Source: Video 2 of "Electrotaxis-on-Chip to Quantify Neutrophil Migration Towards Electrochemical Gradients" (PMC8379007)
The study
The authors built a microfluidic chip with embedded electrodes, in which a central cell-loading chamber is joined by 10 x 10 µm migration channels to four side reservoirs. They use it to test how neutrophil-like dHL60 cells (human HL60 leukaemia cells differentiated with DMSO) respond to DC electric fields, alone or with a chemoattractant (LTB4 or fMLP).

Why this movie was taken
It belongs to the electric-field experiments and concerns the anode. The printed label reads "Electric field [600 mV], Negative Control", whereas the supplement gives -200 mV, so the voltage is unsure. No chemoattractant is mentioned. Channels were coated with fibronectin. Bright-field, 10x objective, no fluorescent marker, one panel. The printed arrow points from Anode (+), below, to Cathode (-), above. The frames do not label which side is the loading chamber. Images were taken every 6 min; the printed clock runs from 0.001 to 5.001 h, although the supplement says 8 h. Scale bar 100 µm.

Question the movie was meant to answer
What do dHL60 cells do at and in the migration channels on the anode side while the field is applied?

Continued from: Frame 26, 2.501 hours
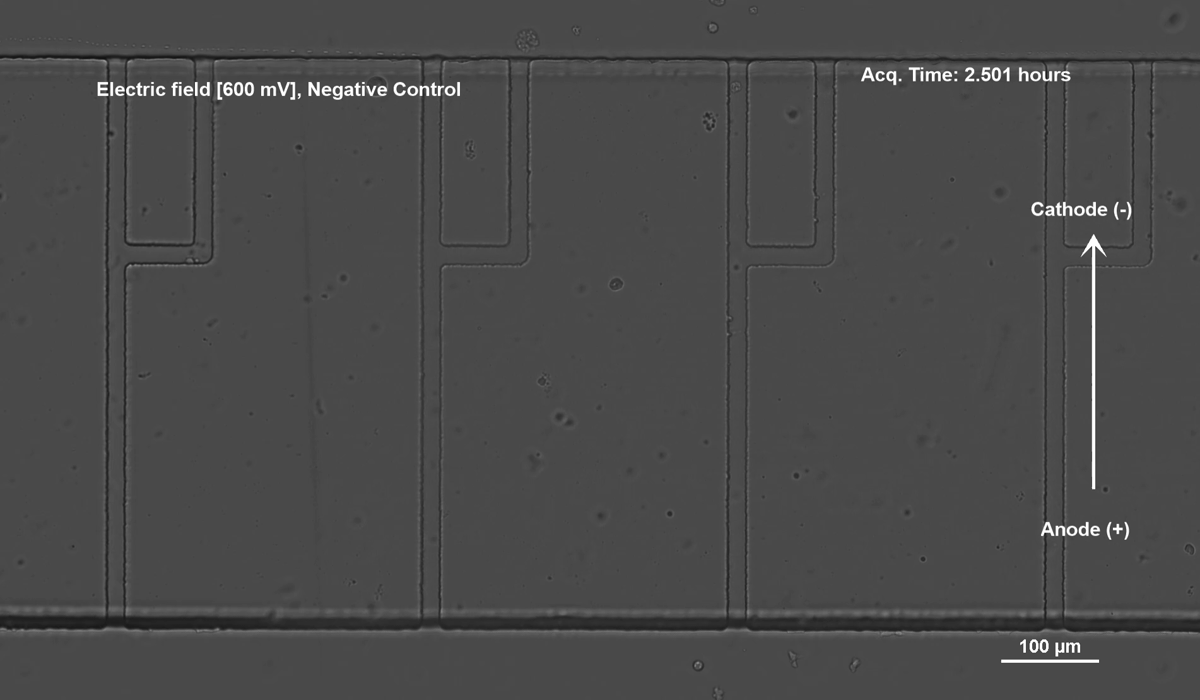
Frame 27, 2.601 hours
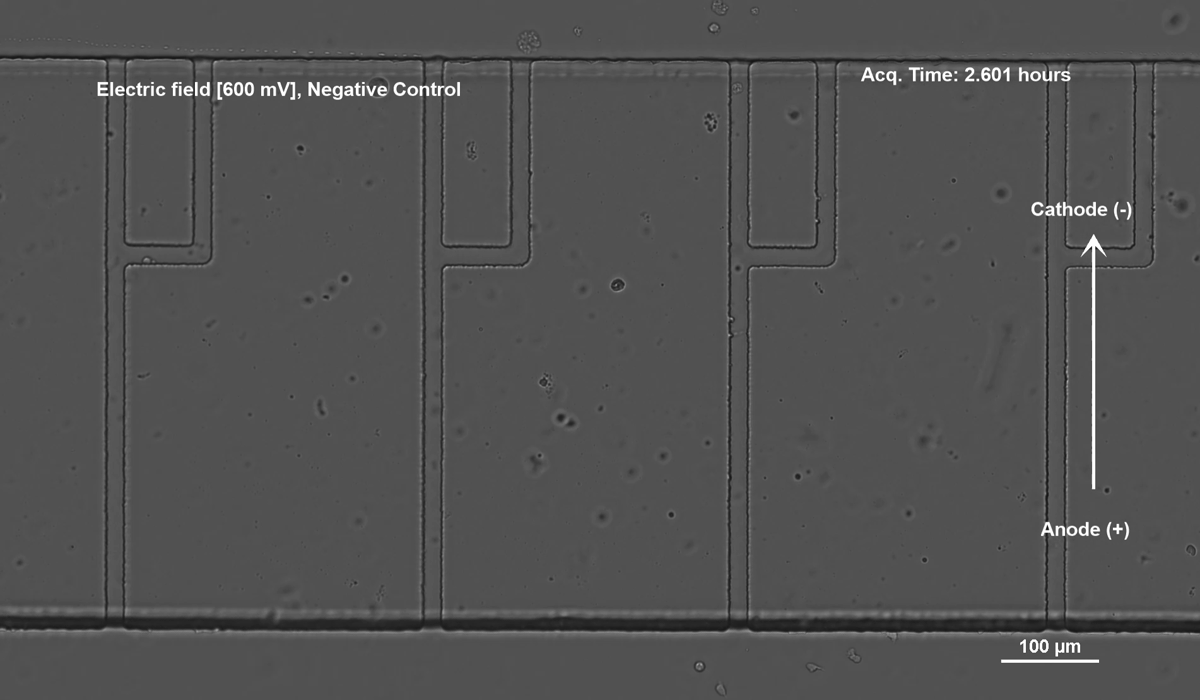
The dHL60 cell that entered from the cathode side is now running along the first side branch's cross-arm toward the straight channel. It advances about 45 µm in 6 min, 7-8 µm/min, faster than its average down the branch, and its body is small and rounded again. Speed gained in a straight stretch fits fast amoeboid crawling, with walls channelling actin growth and myosin contraction along one axis. Passive carriage by flow remains possible.

The route took it anodeward first and now sideways across the field axis, so it does not support simple cathodal guidance.

On the anode side, one irregular cell shifts about 20 µm sideways and slightly away from the channels, while its neighbour edges toward them. The long-stationary cell holds its place. The earlier shared shift toward the channels has therefore not persisted.

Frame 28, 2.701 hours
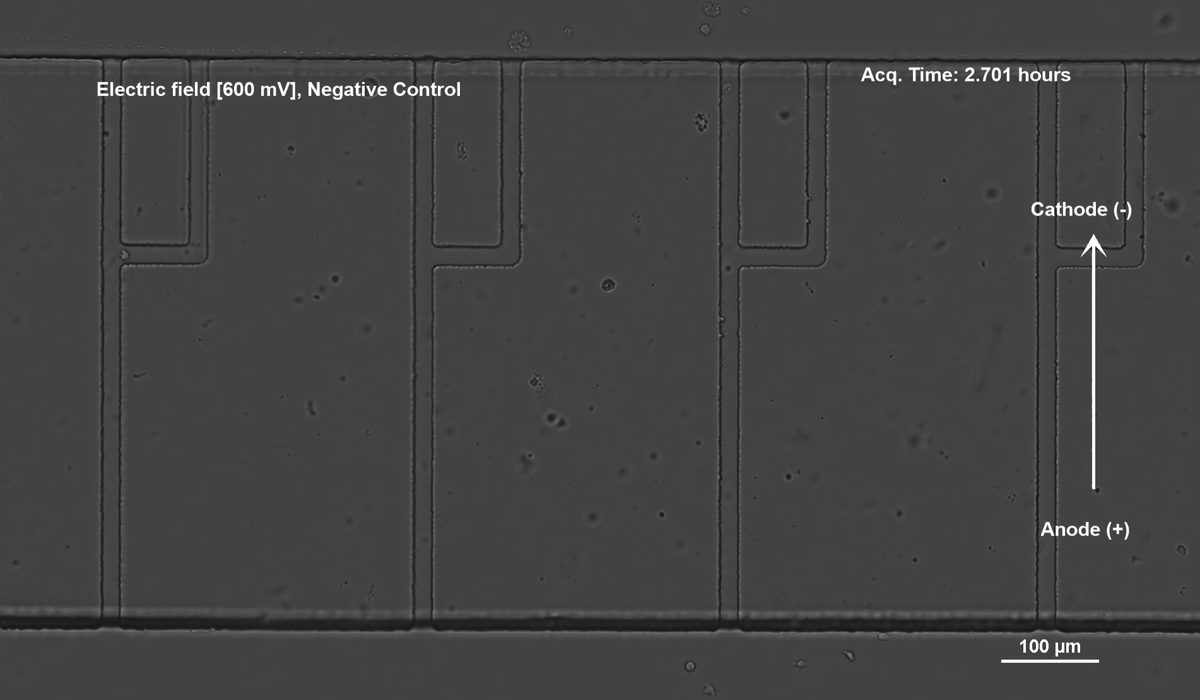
The dHL60 cell in the first side branch has reached the junction with the straight channel, which strengthens the case that it is a migrating cell. After allowing for the field's drift, the small rounded body is about 15-20 µm farther along the cross-arm. That is roughly 3 µm/min, compared with 7-8 µm/min in the interval before. An uneven pace fits crawling better than steady flow, although intermittent flow or field-driven drift of a passive cell is not excluded.

At the junction, the cell can turn cathodeward or anodeward. In other channel studies, HL60 neutrophil-like cells at a fork extend competing fronts, and one begins to retract only late in the decision (PMC10150694); such fronts are not resolved here. Its next turn will be a more direct, single-cell test of any field bias.

On the anode side, one irregular cell narrows and shifts by only about 5 µm, probably remodelling its protrusions. Its neighbours, like the main cathode-side cells, essentially hold their places.

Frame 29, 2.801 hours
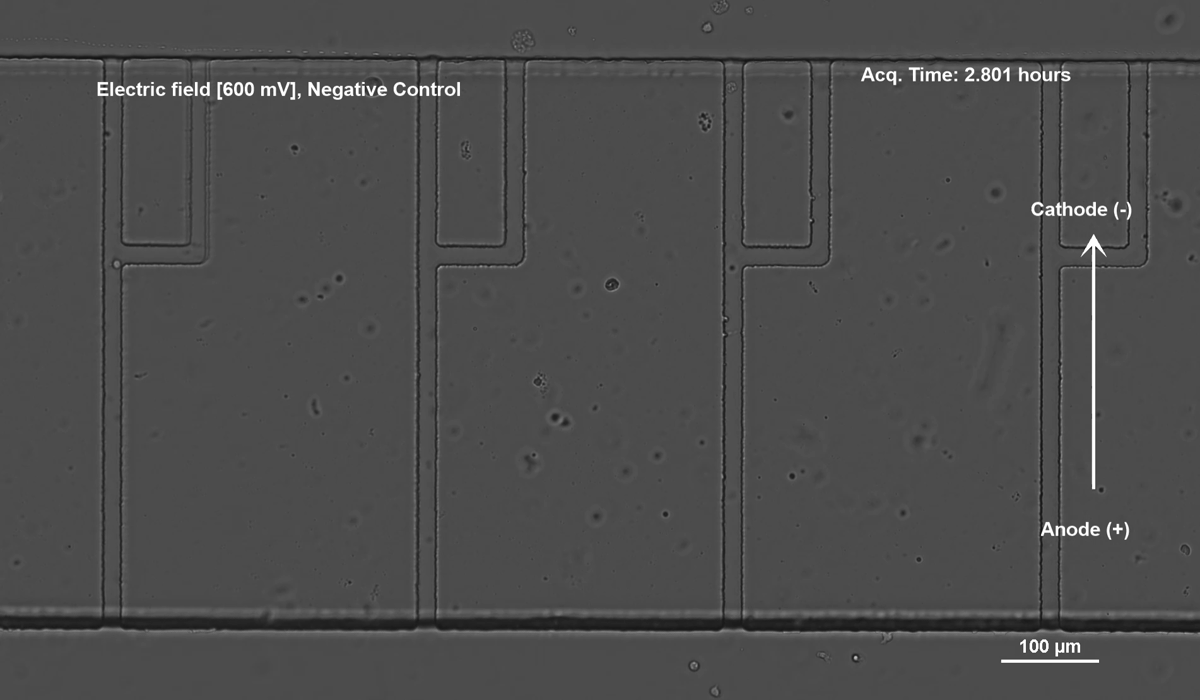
The dHL60 cell in the first side branch has now moved into its junction with the straight channel and made a small anodeward shift there. After correcting for field drift, its rounded body lies about 12 µm farther sideways and 10 µm nearer the anode, at the anode-side edge of the junction. That is a net speed of about 2.5 µm/min, much like the last interval, so it is slow but not stalled. It is probably still coupling actin-driven extension to myosin contraction, although no protrusion is resolved and slow flow could also carry it.

The anodeward step is too short to count as a completed turn, and the cell could still reverse. So far, though, it gives no support to cathodal guidance.

On the anode side, an irregular cell between the third and fourth channels rounds up almost in place, probably retracting its protrusions. The long-stationary cell stays put, and no other clear channel entry appears.

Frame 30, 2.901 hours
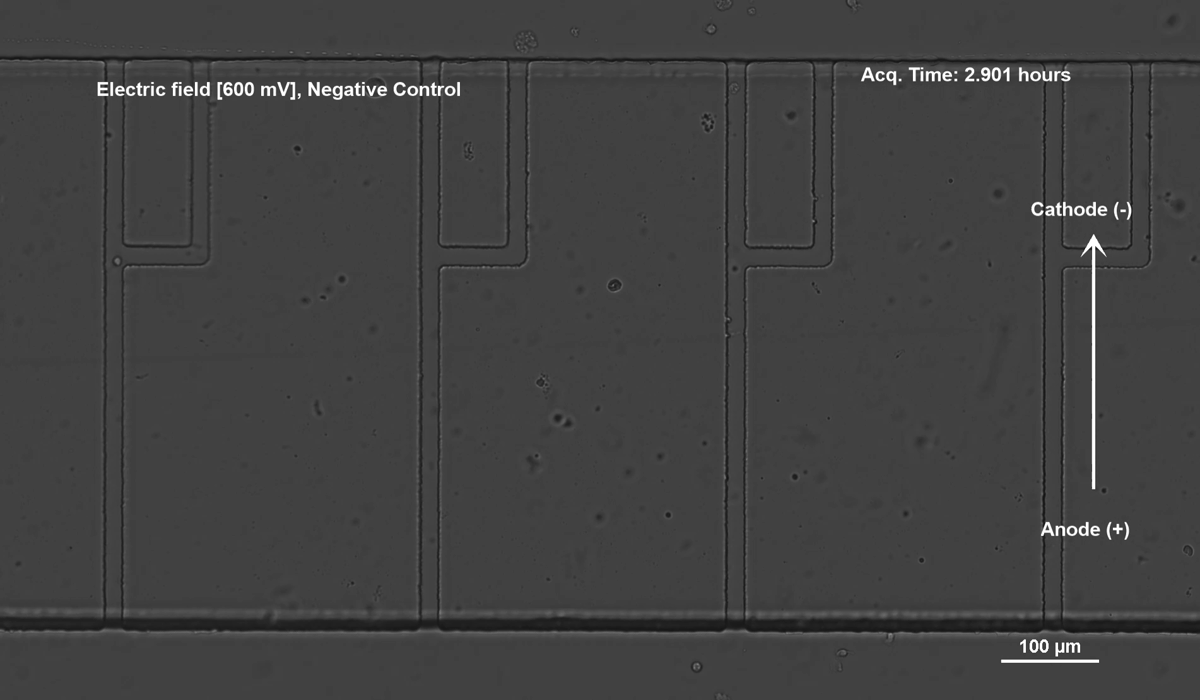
The dHL60 cell in the first side branch has almost paused at the junction, and its anodeward step has not developed into a turn. After correcting for field drift, it lies about 4 µm closer to the cathode, and its outline looks slightly less round. Having slowed to under 1 µm/min, the cell may be retracting a weak front or switching between competing fronts, since the wider junction relaxes the one-axis confinement. Wedging, or slackening flow around a passive body, could look similar. The reversal is too small to indicate cathodal guidance.

On the anode side, two cells between the third and fourth channels have left their places, and an irregular cell or close pair now lies between those positions. The nearest match implies about 15 µm sideways, but identities are uncertain. The cell at the edge of view is gone, while the long-stationary cell holds its place.

In the cathode-side chamber, a cell newly appears at the edge of view, as another nearby is lost; the others barely move. No further channel entry is clear.

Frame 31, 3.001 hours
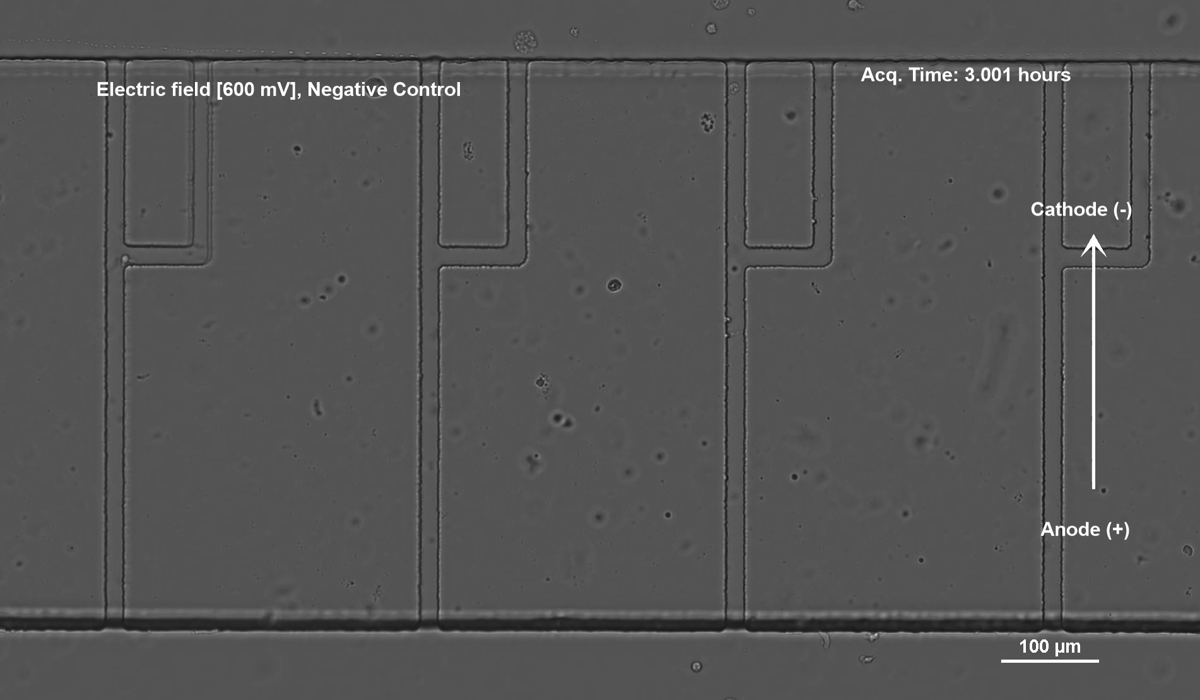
The dHL60 cell at the first junction is still undecided, and now edges back toward the side branch it came from. Relative to the nearest walls, its body lies about 7 µm closer to the cross-arm mouth and looks smaller and less round. At little more than 1 µm/min, this fits a weak front collapsing while another edge pushes, though image distortion around this channel makes so short a step uncertain. Slackening or reversing flow could do the same. Neither cathodal nor anodal guidance has decided the turn.

On the anode side, cells between the third and fourth channels remain active. Where an irregular cell or pair lay, a thin cell now lies near the channel wall and elongated, irregular cells lie 25-30 µm to one side. A pair that separated along opposite headings would explain this, but identities are uncertain. The long-stationary cell and most cathode-side cells barely move, arguing against chamber-wide flow.

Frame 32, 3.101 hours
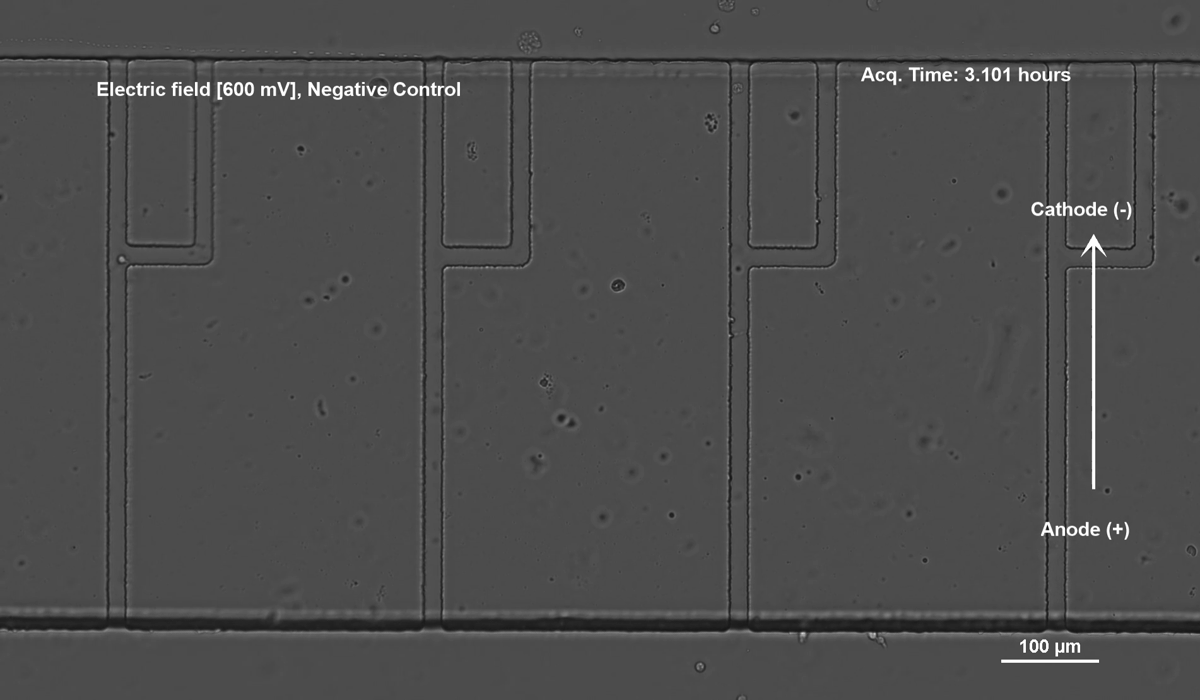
The dHL60 cell at the first junction reverses again, leaving the cross-arm mouth for the straight channel. Relative to the walls it moves about 7 µm sideways, at just over 1 µm/min, with almost no cathodal or anodal component. This back-and-forth weakens the idea of steady flow and fits competing, short-lived actin fronts, though a loose passive body could also wobble.

The rounded granular body in the third channel has kept its place since the opening frame, so it never made a visible entry. Its fine texture keeps changing while nearby specks do not, which fits an immotile, perhaps dead, cell better than a fixed part of the device.

On the anode side, two irregular cells now lie against the wall before the fourth channel; one probably crawled about 20 µm, partly toward it. The thin cell may have run about 27 µm the opposite way along the wall. The long-stationary cell stays put, so a shared field-driven heading is still not visible.

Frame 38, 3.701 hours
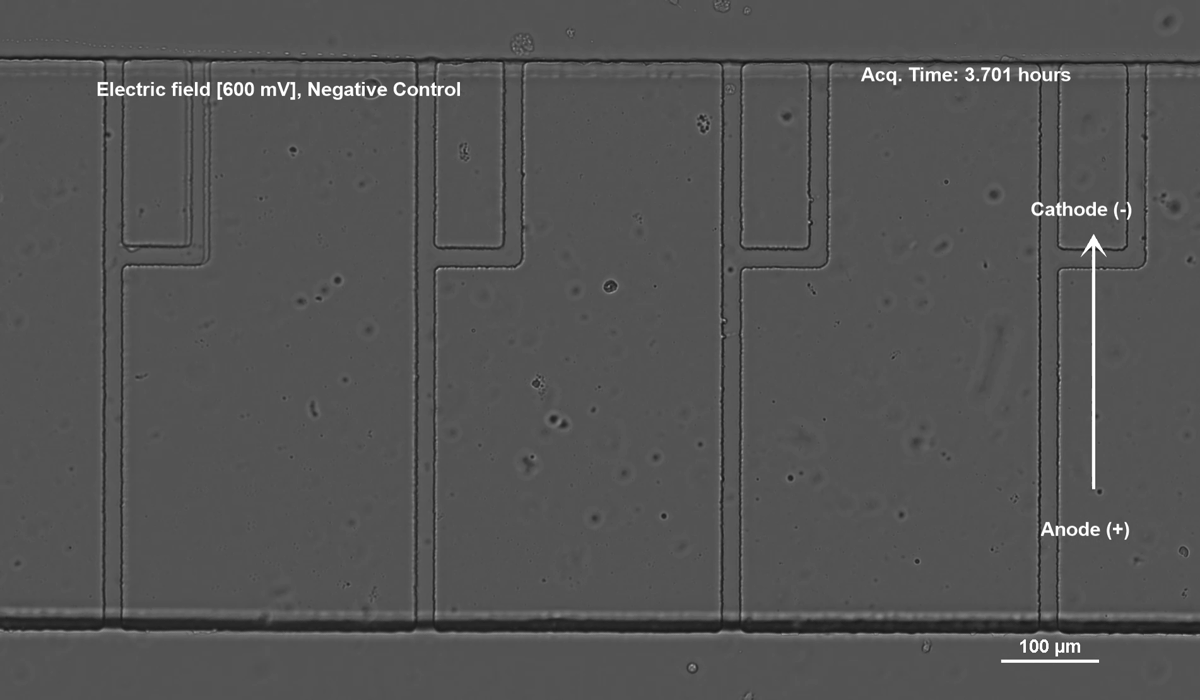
The dHL60 cell at the first junction leaves it, but only to shuttle along the side branch's cross-arm and come back. It moves about 45 µm along the arm by 3.201 h and reaches the bend by 3.301 h, about 75 µm away, at 6-7 µm/min. It lingers there, flattens against the wall by 3.501 h, then returns and is again at the junction end by 3.701 h. An active front probably re-formed on the branch side after about half an hour of hesitation, then collapsed and re-formed at the other end; oscillating flow could do the same. The runs lie across the field, so they are not evidence of guidance. The third-channel body still has not moved.

In the cathode-side chamber, a rounded cell that had kept its place since the start moves off at 3.401 h, spreads a broad, thin front by 3.501 h and has left view by 3.701 h. Roundness here was therefore a resting state, not death. Another cell comes in from the far edge and reaches the wall near the fourth channel's mouth.

On the anode side, cells near the wall spread along it before most disappear from view, leaving one slightly off it between the third and fourth channels. The long-stationary cell stays put.

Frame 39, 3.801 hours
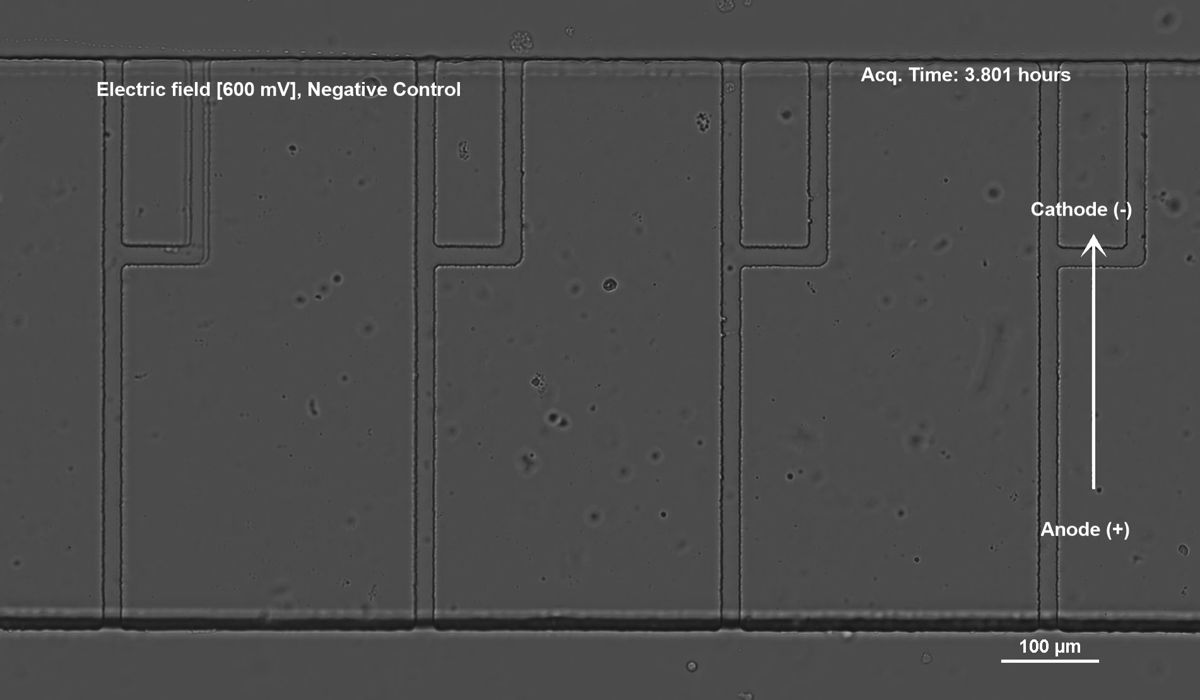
The dHL60 cell in the first side branch is still shuttling along the cross-arm rather than choosing a direction along the field. From the junction end of the arm it moves about 40 µm back toward the bend in 6 min, roughly 7 µm/min, a typical amoeboid burst, keeping to the cathode-side wall of the arm. Repeated returns fit an actin front that collapses and re-forms at the opposite end, though oscillating flow could also carry a body back and forth.

In the cathode-side chamber, the cell by the fourth channel is gone from the wall; the printed clock covers that channel's mouth, so an entry could be hidden there.

On the anode side, the elongated cell between the third and fourth channels rounds up and shifts about 12-14 µm away from them, probably after retracting. A flattened body, perhaps another cell, newly appears against the wall nearby. The long-stationary cell and the third-channel body hold their places, so the field still imposes no shared heading.

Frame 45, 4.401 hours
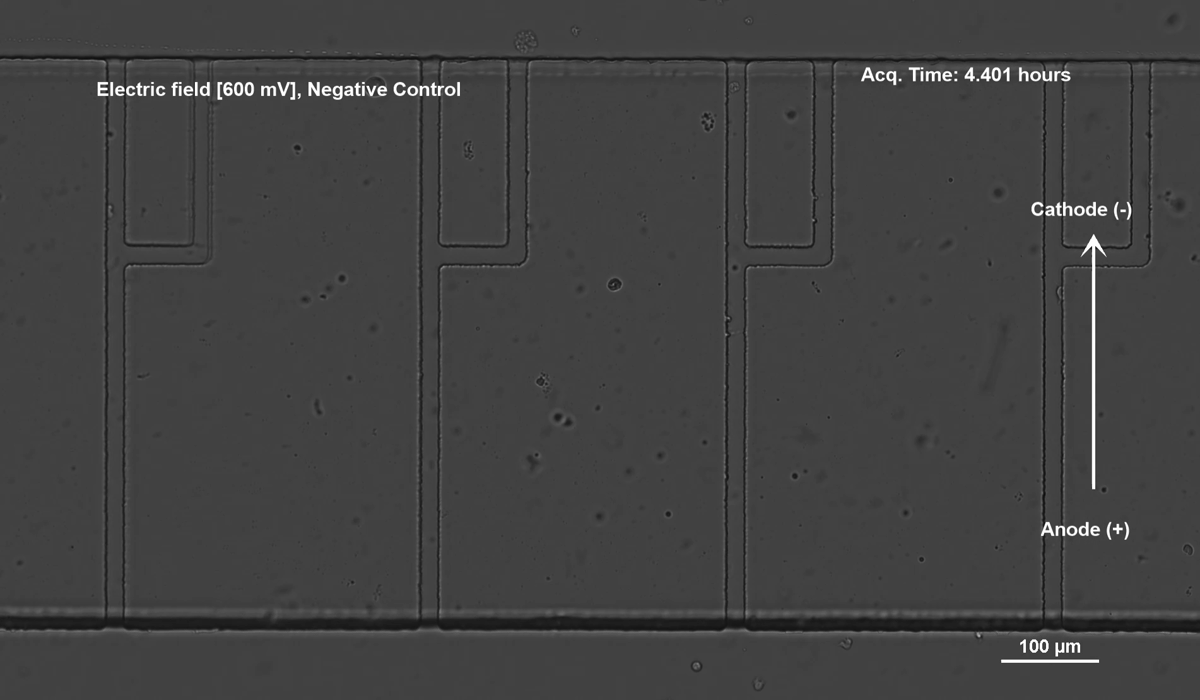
Two dHL60 cells now work in straight channels, and one of them has tried both directions along the field. The shuttling cell goes back to the bend, returns along the cross-arm to the first junction by 4.101 h, and turns cathodeward into the straight channel. By 4.301 h it is about 60 µm beyond the junction, having moved 5-6 µm/min; by 4.401 h it has already come back about 20 µm. Its first cathodeward choice has thus lasted about a quarter of an hour, no longer than its other runs, which fits a front that keeps collapsing.

In the fourth channel, a spread, branching cell appears just below the cathode-side mouth at 3.901 h, after a cell had approached that mouth along the wall. It passes the junction without turning aside and at 4.401 h is about 35 µm anode-side of it, at a nearly steady 6 µm/min. Its changing, pronged outline marks it as a live cell that crawls along the walls. One cell turning back while another runs on argues that cell polarity, more than a shared push, sets these paths.

On the anode side, cells near the wall have rearranged, while the long-stationary cell stays put. The third-channel body does not move.

